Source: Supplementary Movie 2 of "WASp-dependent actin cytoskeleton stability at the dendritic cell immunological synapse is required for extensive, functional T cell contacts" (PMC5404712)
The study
The authors use mouse bone marrow-derived dendritic cells (DCs), wild type or with altered WASp, an actin regulator, to study the DC actin cytoskeleton at contacts with T cells or with artificial lipid bilayers carrying antibodies.

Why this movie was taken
It is a comparison for films of DCs on antibody-bearing bilayers. Here a wild-type DC expressing actin-mCherry sits on poly-L-lysine, with no bilayer mentioned. Single panel, live confocal imaging at 37°C with a 63x oil objective. Colour is a 16-colour look-up table of actin-mCherry intensity, not separate markers: black and blue are low, green and yellow higher, red and white highest. The printed clock runs from 00:00 to 06:56 (apparently min:s), about 2 s per frame. Image size is given as 41.8 µm2, probably meaning 41.8 µm per side.

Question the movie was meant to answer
How are actin and cell shape arranged in a DC on this surface, and do they change over time?

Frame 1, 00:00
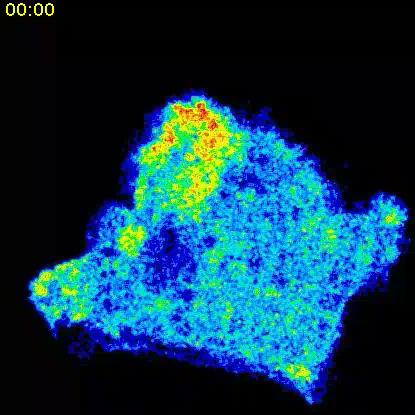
A dendritic cell controls its shape with cortical actin. Branched networks, nucleated by Arp2/3 downstream of activators such as WASp and WAVE, push the membrane outward, while actomyosin tension pulls between adhesions. In work on T cell contacts, DC actin also helps stabilise the synapse. Here the wild-type cell has only poly-L-lysine beneath it, whose positive charge holds the membrane without presenting a specific receptor ligand. The film therefore probes how actin and shape behave without bilayer-bound antibody. Actin-mCherry reports both monomer and filament, so a strong signal means more local actin or a thicker cell region, not polymerisation as such.

The cell is already well spread, roughly 38 µm across if the field is 41.8 µm wide, and its actin is unevenly distributed. One broad lobe, about 10 µm wide, holds the densest actin, concentrated along its outer rim and one flank, as expected of a ruffle or lamellipodium. Smaller actin patches mark the other corners, and the gently concave edges between some of them suggest a cortex under tension between adhesions. Most of the body carries moderate, mottled signal; an actin-poor area behind the lobe is possibly the nucleus or a large organelle. One frame cannot show whether the lobe is advancing, retracting or stable.

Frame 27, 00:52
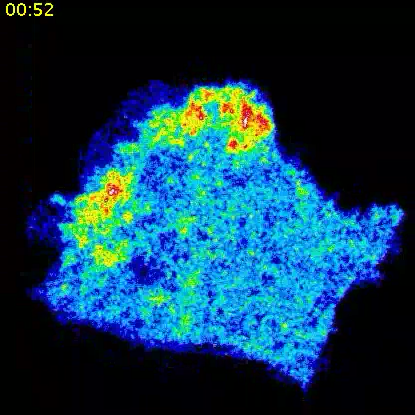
The dendritic cell is rebuilding its actin into a broad protrusive front within a minute, so actin is highly dynamic on poly-L-lysine. The lobe's inner actin fades while dense foci persist at its rim and appear further along the edge, and the lobe widens into the neighbouring shoulder. On the other flank the small patch edges outward, and from about 00:24 a stronger focus arises roughly 4 µm nearer the lobe, filling the notch between them. Beyond this band, a faint sheet spreads roughly 4 µm; it is probably a thin lamellipodium or ruffle, its weak signal reflecting little cell volume or a membrane partly out of the focal plane.

Local Arp2/3-driven assembly probably feeds the foci, although folding or thickening could also brighten them. Meanwhile the actin patches at the distant corners dim, and the lower tip and the corner beside the new front each draw in by about 2 µm. Gains at the front slightly exceed these losses, so the footprint shifts forward without shrinking, as in early migration. The actin-poor area shrinks markedly, making a nucleus fixed in this plane less likely; a vacuole or a change in height is possible.

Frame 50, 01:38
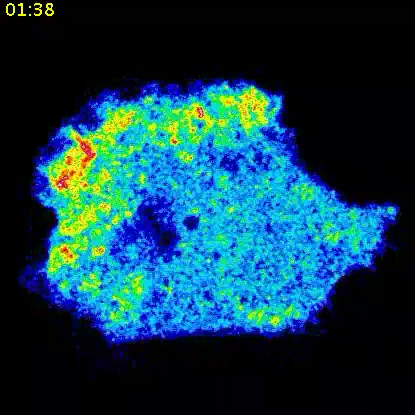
The dendritic cell is converting one lobe into a continuous front along its upper and outer flank while withdrawing the opposite corner, so it is becoming polarised without bilayer-bound antibody. Dense actin on the flank moves outward about 5 µm in 46 s into the area held by the faint sheet, supporting the view that this was a thin leading lamella that the cell then filled. The densest actin resolves into short, changing ridges, probably ruffles or folds, with Arp2/3-driven assembly likely behind them. A thin curved rim briefly loops beyond this edge, perhaps a ruffle or bleb. The original lobe keeps its edge but loses much of its dense actin, leaving discrete spots about 1 µm wide. One of them has held its position within about 0.5 µm since about 00:30, so it may be a podosome fixed to the substrate.

The lower tip retracts by roughly 5 µm, mostly between about 01:08 and 01:22, leaving a straight margin; adhesion release under actomyosin tension is likely. The footprint does not shrink, because the front gains as much as the rear gives up. The actin-poor area enlarges again beside a small round void, perhaps a vacuole, so its earlier shrinkage was weak evidence against a nucleus.

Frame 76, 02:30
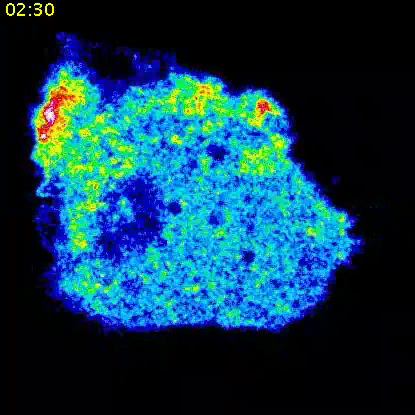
The dendritic cell now focuses its front into one corner while its body moves forward behind it. Its densest actin moves about 5 µm outward, away from the body, as separate ridges merge into one intense focus by about 01:56 that later lengthens along the edge. A faint sheet spreads ahead of the whole shoulder first, but dense actin fills only its corner end. The rest thins to a weak rim around a darker gap, more like a lifted ruffle than a productive lamella, so the sheet does not reliably predict where the cell advances. Local Arp2/3-driven assembly probably drives the focus, though thickening would also brighten it.

Below this corner, dense flank actin draws inward, leaving a faint fringe. The opposite pointed tip retracts about 3.5 µm, mostly between 02:04 and 02:22, and its edge rounds, consistent with adhesion release under tension. The actin-poor area and its neighbouring void both move about 2 µm toward the front, while the podosome-like spot in the upper margin stays in place until it fades at about 02:04, so the cell body is translocating over its substrate. The footprint peaks near 02:10 and then starts to fall. A second void becomes sharply round, possibly a vacuole or macropinosome.

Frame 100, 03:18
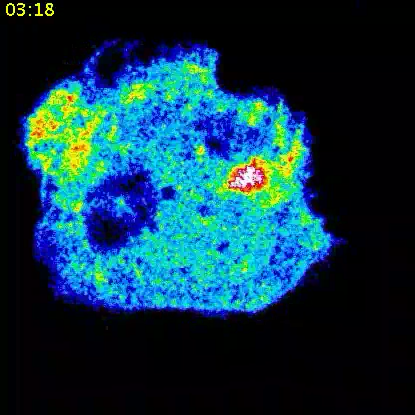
The dendritic cell shifts its densest actin from the leading corner to a new focus within the cell body, about 5 µm behind the nearest flank edge. The focus arises around 02:30 from a moderate band reaching in from that flank, grows to about 4 µm, and drifts roughly 2 µm inward while the flank beside it bulges out by nearly 2 µm. It is largest near 03:08–03:12 and already shrinking by 03:18. This favours local assembly, probably Arp2/3-driven, over transport from the corner. It is too large for a single podosome; a podosome cluster, dorsal ruffle or macropinocytic cup are all possible, and the inward drift leans toward a ruffle or cup. It forms without bilayer-bound antibody, so such a focus alone would not prove an antibody response.

The leading corner's compact ridge spreads and dims, mostly after 02:54, as its edge rounds, so that polarity was transient. The upper shoulder advances about 2 µm, and moderate actin fills part of the faint sheet I had called unproductive. The opposite tip and lower margin draw in by about 2 µm, and for the first time losses clearly exceed gains, so the footprint shrinks by about 6%. The actin-poor area becomes darker and more sharply bounded, compatible with a nucleus or large vacuole.

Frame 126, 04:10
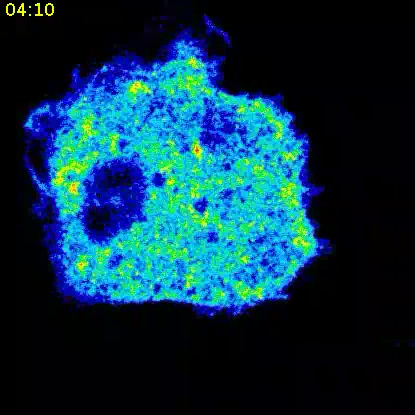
The dendritic cell dismantles its large actin foci and nearly stops protruding, so its footprint shrinks by about 10% while its remaining actin becomes more evenly distributed. The interior focus fades where it stands and is gone by about 03:42, roughly a minute after it formed. Filament disassembly outpacing Arp2/3-driven nucleation is likely, though flattening or a move out of focus is possible. This short life suits a dorsal ruffle or macropinocytic cup better than a stable podosome cluster. A lasting, roughly 1 µm spot nearby is more podosome-like: it stays within about 0.3 µm while a void beside the probable nucleus slides past by over 1 µm.

Two smaller foci arise by 03:36, one on the upper projection, where a faint sheet spreads ahead, and one on the original lobe's rim. Both largely fade by 04:10. The former leading corner loses its dense actin, and its main body draws back 2–3 µm, leaving thin looping rims, probably ruffles. The shoulder's earlier loop collapses by 03:52. The actin-poor area shifts about 1 µm toward the former leading flank and keeps a sharp oval border, strengthening the case for a nucleus.

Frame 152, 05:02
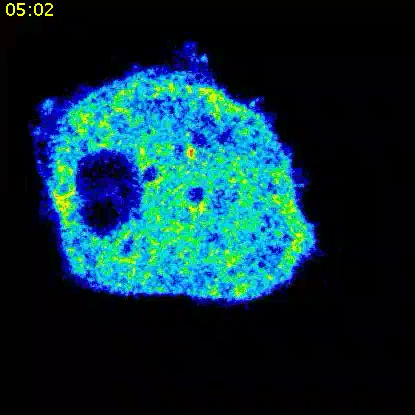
The dendritic cell draws in its outline and becomes rounder, with no new dominant front replacing the earlier ones. The upper projection withdraws about 3 µm. Its narrow tip goes first, by about 04:36, and the broader edge follows slowly, leaving faint actin remnants outside that may be ruffles or retraction fibres. The neighbouring flank draws in 1–2 µm and the lower margin about 1 µm, while one side tip holds its place and keeps its actin, probably still adherent. Small actin foci gather along the withdrawing upper margin by 04:54, consistent with cortical actomyosin contraction, though local Arp2/3-driven assembly or edge thickening could also brighten them.

The probable nucleus darkens slightly and shifts about 1 µm toward the former leading flank, as do the two nearby voids, suggesting coordinated movement of the cell interior. The roughly 1 µm actin spot persists nearly in place, which still fits a podosome, although this marker alone cannot identify one. The thin loops at the former leading corner shrink to a short fringe, supporting their reading as ruffles.

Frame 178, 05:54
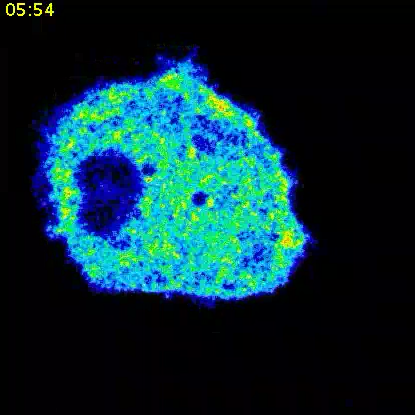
The dendritic cell keeps contracting slowly while rebuilding one small protrusion on its upper margin. Its upper shoulder, neighbouring flank and lower corner beside the probable nucleus draw in by about 1–2 µm, gradually rather than as an abrupt adhesion release, and the footprint falls by only about 4%, so contraction is slowing. Between them, moderate actin extends about 1 µm into the faint remnants left by the earlier withdrawal, and a focus gathers at its base by 05:46. Renewed Arp2/3-driven assembly is likely, although retraction around a still-adherent point sharpens the peak. That makes some of those remnants more likely attached membrane than discarded ruffle.

At the side tip, a rim band of actin strengthens by 05:20, then condenses into a compact focus as the tip pulls in about 1 µm, consistent with a contracting cortex; I had described this tip as holding its place. The dense ridge beside the nucleus breaks into small spots. The probable nucleus and voids barely move, so remodelling is now mainly peripheral. The podosome-like spot weakens after about 05:26, having lasted some 160 s; podosome actin cores in mouse dendritic cells average 196 s (PMC4179490), so its life fits that reading.

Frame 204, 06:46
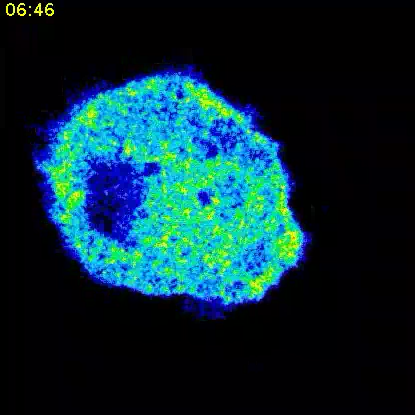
The dendritic cell stops shrinking at about 06:20 as a smooth, compact oval, still assembling actin in short-lived patches but not sustaining a front. The small upper protrusion fails to mature: its basal focus fades by 06:02, and the peak flattens by about 1 µm. Beside the probable nucleus, an intense focus appears by 06:02, with a second in a small spur by 06:08. Both dim by 06:20, and the spur merges into a smoother flank by 06:46. A local Arp2/3-driven burst followed by rapid disassembly is likely, although membrane folding is possible.

The side tip's compact focus broadens along the rim, and a second band forms below it by 06:38 with a shallow indentation between, perhaps reflecting uneven cortical tension. A faint fringe extends about 1 µm from the lower margin, so protrusion has not stopped.

The probable nucleus looks narrower, less dark and more ragged, and its centre shifts back slightly toward the cell's middle; a height or focus change could explain this. A patch beside the central void brightens by about 06:08, then breaks up, too brief and too close to the void to count as a lasting podosome.

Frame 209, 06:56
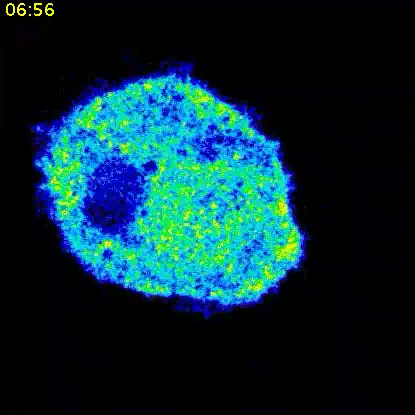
The dendritic cell holds its compact oval outline over these last 10 s while small-scale actin turnover continues at its rim. The shallow indentation below the side tip largely fills, and the two bands beside it become less distinct, suggesting that the uneven tension I proposed there was brief or that weak protrusion offset it. Actin beside the probable nucleus peaks by 06:48, then disperses without pushing the edge outward.

The central void fades from about 06:52 and is lost by 06:56, while a smaller one, about 1 µm wide, becomes clear below the probable nucleus. Vacuoles or macropinosomes probably move through the focal plane, although shrinkage or collapse is possible. The probable nucleus regains a smoother oval border, so its ragged look was transient.

The cell ends about 28 µm along its longest axis, down from 39 µm, and has lost about a quarter of its starting footprint. Without bilayer-bound antibody it thus formed strong but transient actin foci and fronts, then contracted. One cell cannot show whether the surface, normal behaviour or imaging stress caused that contraction.

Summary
A dendritic cell sets its shape by balancing actin assembly, which pushes the edge out, against adhesion and actomyosin tension, which draw it in. At 00:00 this cell is spread, lobed and about 39 µm long, with its densest actin in one lobe. By 01:38 dense actin forms a front along the upper and outer flank as the lower tip retracts; around 02:30 the front narrows to one corner, and the opposite tip withdraws. Until about 02:10 front gains match or exceed rear losses: the footprint edges up from about 605 to 650 µm² while the cell body moves toward the front at roughly 2 µm per minute. This is a spell of migration rather than contraction. Net loss starts after about 02:10 and becomes clear by 03:18. A focus about 4 µm wide builds inside the body from about 02:30 and vanishes by about 03:42, while the corner front fades. Protrusion then nearly stops, and the footprint falls to about 450 µm² by 06:20 and holds there. The cell ends as a smooth oval, about 28 by 23 µm. Arp2/3 and myosin are inferred from other work.

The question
The movie answers clearly for this cell, and only partly for dendritic cells on poly-L-lysine. Actin is uneven and mobile: it concentrates in a lobe (00:00), then a broad front (01:38), then a corner and an interior focus (02:30–03:18). Dense actin covers roughly 4–6% of the footprint for most of that time but about 1% by 03:44 and almost none by 04:10, leaving small patches mostly near the rim. Shape changes with it, from lobed and angular to a smooth oval. No large focus or front lasts the whole movie. In the two bilayer films of the same study, the cells do not contract in this way over 28 min: one keeps a compact footprint with many foci, and an interior focus near one position lasts at least 4 min; the other enlarges and keeps a crescent of actin. Their genotypes could not be matched to the files, and the optics and frame rate differ, so this suggests more lasting actin structures on antibody but does not prove it. The marker cannot separate assembly from thickening.

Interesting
1. Actin-mCherry signal in the central body rises slightly, yet the summed signal in this plane falls by about 30% from 01:38, in step with the footprint. The cell may thicken out of the plane as it contracts, or fluorophore may bleach. Moderately sure of the change, though the display scale is coarse; unsure of the cause. Test: z-stacks with a cytosolic volume marker, plus myosin inhibition and low-light controls.

2. The interior focus grows from a band at the flank, drifts about 2 µm inward and fades after about a minute, which could mark a dorsal ruffle or macropinocytic cup. Low to moderate confidence, since I saw no void form from it. Test: fluid-phase dextran, a membrane marker and z-stacks, with Arp2/3 inhibition.

3. Spots about 1 µm wide stay nearly fixed while the body slides past: one in the upper front (about 00:30–02:04), another inside (about 02:44–05:26). They may be podosomes, whose actin cores last 196 s on average in mouse dendritic cells (PMC4179490), forming without an added integrin ligand. Moderate confidence. Test: vinculin or β2 integrin with actin in total internal reflection microscopy, in wild-type and WASp-deficient cells.

4. The actin-poor area is close to full size by 02:30 and a sharply bounded oval by 04:10, and it moves with the neighbouring void. It is probably the nucleus settling into the focal plane; a large vacuole remains possible. Test: a live DNA dye with a membrane marker in three dimensions.

